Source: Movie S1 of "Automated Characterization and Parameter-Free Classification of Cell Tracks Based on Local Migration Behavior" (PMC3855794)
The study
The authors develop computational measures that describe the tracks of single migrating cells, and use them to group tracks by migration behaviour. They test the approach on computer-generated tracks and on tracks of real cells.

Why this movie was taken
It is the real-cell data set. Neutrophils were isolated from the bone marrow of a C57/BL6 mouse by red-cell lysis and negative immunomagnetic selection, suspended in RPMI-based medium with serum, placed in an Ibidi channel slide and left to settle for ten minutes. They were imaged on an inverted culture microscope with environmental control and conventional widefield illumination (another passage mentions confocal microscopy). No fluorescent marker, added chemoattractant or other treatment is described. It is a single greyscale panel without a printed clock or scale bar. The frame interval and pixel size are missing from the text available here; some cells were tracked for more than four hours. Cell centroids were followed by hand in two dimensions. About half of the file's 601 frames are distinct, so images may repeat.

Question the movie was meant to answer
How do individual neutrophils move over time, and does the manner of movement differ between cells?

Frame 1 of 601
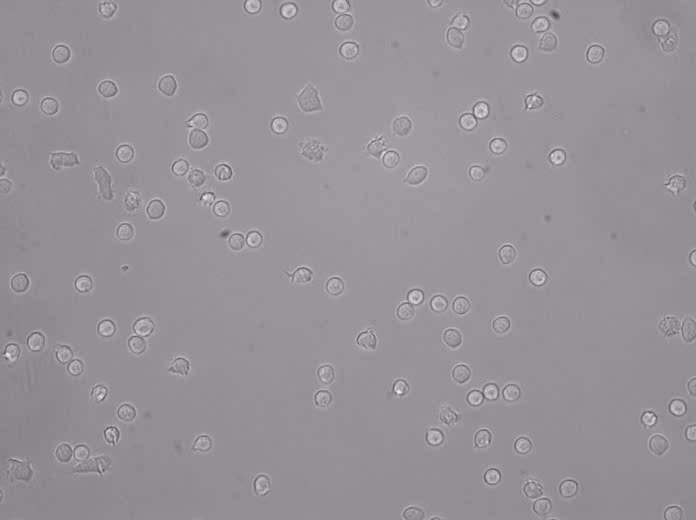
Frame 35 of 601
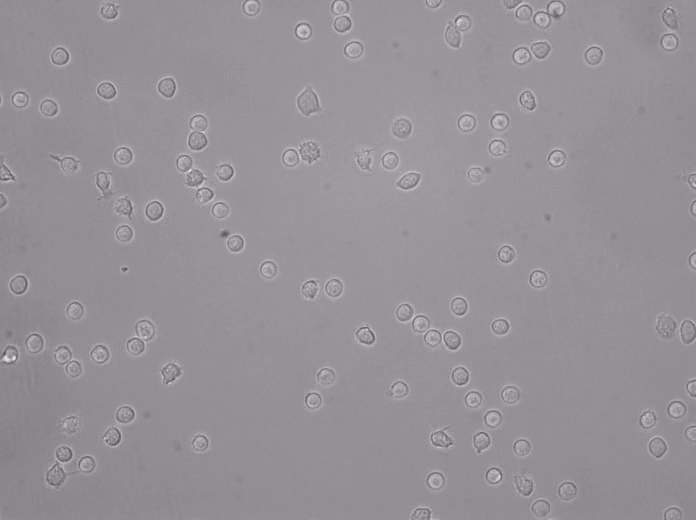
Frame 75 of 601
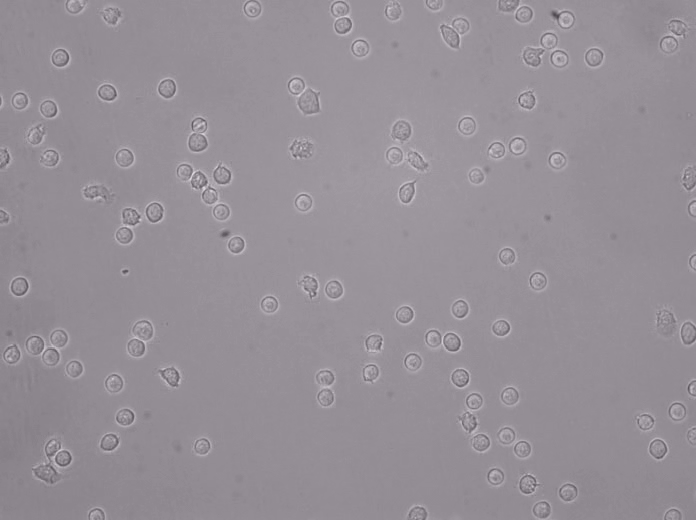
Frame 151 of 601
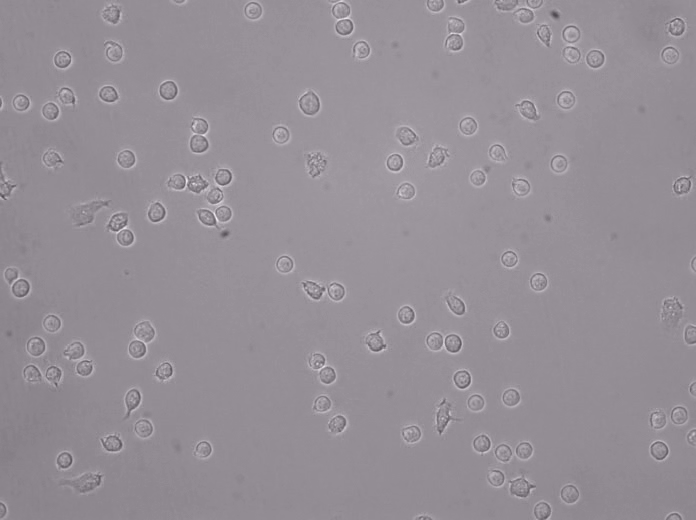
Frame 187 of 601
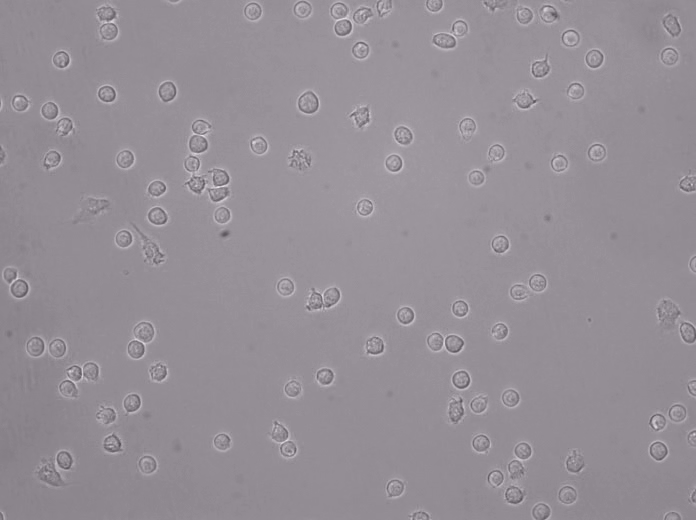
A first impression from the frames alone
One highly active cell keeps a home range for the whole movie while changing from compact to bristly to sheet-like. The notes treat an early bristling cell, a later ruffled cell and a late tapered sheet below the centre as separate episodes. Nearest-match following through the sampled frames suggests they are one cell. It is compact and angular in frames 1-86, bristly in 103-267, polarised in 292-351, and then mostly a broad sheet with a taper from 377 to 601. It remodels in nearly every sampled frame, yet stays within about one and a half diameters until roughly 292. After that it roams only about three diameters and ends close to where it began, while neighbours cross the area. This is confined motion with a slow increase in spreading, unlike both the resting cells and the crawlers. It could be a monocyte or macrophage-like contaminant, a neutrophil with defective rear release, or a cell on a sticky patch. Identity is least certain around frames 351-377 and 515-549.

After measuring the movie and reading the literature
A restless white blood cell stays near home
One cell in a mouse neutrophil preparation can be followed through the whole movie, reshaping and slowly spreading without ever going more than about three cell widths from its start, but the authors already plotted what is very probably this track as an example of confined migration, and a few other cells in the field also stay active within a small area.

What cannot be tested comes first: there is no stain, no substrate map and no second movie, so cell type and cause stay open. Everything below is one cell in one movie.

The first reader suspected that three episodes below the field centre belong to one cell. They do. Contact sheets show a continuous cell through both doubtful intervals; at frames 363-371 it sits between two others, then fans out.

It has two phases. Until about frame 291 it bristles almost in place, with a radius of gyration of 5.7 px, under a third of a cell diameter. That is smaller than randomly turned steps would give at three of four block lengths, although its maximum displacement is not significant. Afterwards it makes looping excursions of up to three diameters and ends 16.6 px from its start. This second half alone fits a persistent random walk (p 0.08-0.83), so 'home range' is shown for the first half and descriptive for the rest. Positions after frame 361 were read by hand.

The cell also spreads, from 550 to about 990 px2, returning to 700-760 px2 in two compact intervals. Its contrast falls to 9-10 grey levels while round neighbours stay near 16, so this is not defocus. Spread area does not explain the motion: after frame 291 there is no correlation, and the compact intervals are no slower.

It is not unique. Among 35 long early tracks it ranks sixth in shape activity. The five above it have a small range too, and three of those five pass the confinement test. Early growth is less common: 6 of 35 tracks, the target included, grow more than 1.1-fold. Larger objects become frequent only late.

The simplest account is an adherent neutrophil that first protrudes without stable polarity and later spreads and wanders. A monocyte contaminant is the main rival. A lasting rear-release defect fits poorly, because the tail retracts and the cell rounds up.

The source paper largely has the motion. It defines a 'strongly confined' type, and Fig 10C plots a track at x 342-408, y 307-381, against x 351-400, y 309-377 here, with the same dense core and upper-left spur. The published trace has excursions I do not see. The passages read mention no shape. Low-contrast spreading is described in human neutrophils (PMC6397148) and unstimulated spreading in mouse marrow neutrophils (PMC11927589).

What remains is one cell's shape history inside a track already plotted: real, but ordinary in kind.

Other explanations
1. Monocyte or macrophage-like contaminant, about 25%. FOR: large thin ruffling sheet; early growth that most cells lack; negative selection in a comparable protocol gives almost 90% mature neutrophils (PMC3044161). AGAINST: the main contaminant there is lymphocytic; the target starts only modestly large (550 against about 410 px2); many cells become irregular late. Needs a stain; cannot be run.
2. Defective rear release, about 7%. FOR: long taper at 441-499 and 555-563. AGAINST: the taper retracts and the cell rounds up twice (423-435, 501-521), moving no slower then.
3. Sticky patch, about 5%. AGAINST: the cell moves up to 51 px from its start, and neighbours cross and touch it without staying (by eye). Substrate not mapped.
4. Different cells taking turns, about 2%. AGAINST: continuous image series.
5. Chance confinement of a random walk (a statistical alternative to the home range, not to the cell type). For Rg in frames 1-291 it is rejected at three of four block lengths; for maximum displacement and for frames 291-601 it is not rejected.
6. Focus or drift artefact, under 1%: neighbours keep contrast 15.8-16.0 while the target falls to 9-10; many round cells have Rg near 2 px over 291 frames.

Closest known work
Nearest: PMC3855794 (source, opened). Same field and very probably the same track, classed as strongly confined. Left as new: only the shape history of this one cell. 
PMC6397148 (opened): human neutrophils in bright field spread transiently, lose contrast and break automated tracks. Same low-contrast spread state; differs in species, one-hour example, and no link to confinement. 
PMC11927589 (opened): mouse marrow neutrophils spread on a weakly adhesive coating without external stimulus; frames seconds apart, no home range in the passages read. 
PMC3044161 (opened): negatively selected mouse marrow neutrophils, almost 90% mature, unstimulated cells without profound migration over 3 h; no shape history in the passages read. 
PMC3808352, PMC9630475 (abstracts only): neutrophil uropod retraction defects, genetic or infected; the target here does retract.

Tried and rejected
- Shape state sets motion: overall correlation (rho 0.62) mostly reflects the two halves of the movie; absent after 291, where compact intervals are slightly faster and straighter. One first-half sample gives 0.67 (n = 13), but all overlapping first-half windows give 0.20. 
- Field-wide spreading from the start: not supported, 6 of 35 early tracks grow above 1.1-fold; the rise in large objects is late. 
- All five active tracks confined: only three of five pass. 
- Automatic target tracking: right to about frame 361, then merged and was lost by 469, so discarded; a first version failed at frame 13. 
- Merged masks after 361 excluded from areas (262 of 301 kept). 
- Dust-based drift check spoiled by passing cells; near-stationary round cells used instead. 
- The (313,150) track probably swaps cells near 217-253. 
- Contact-induced rounding (363-371): one episode, not pursued.

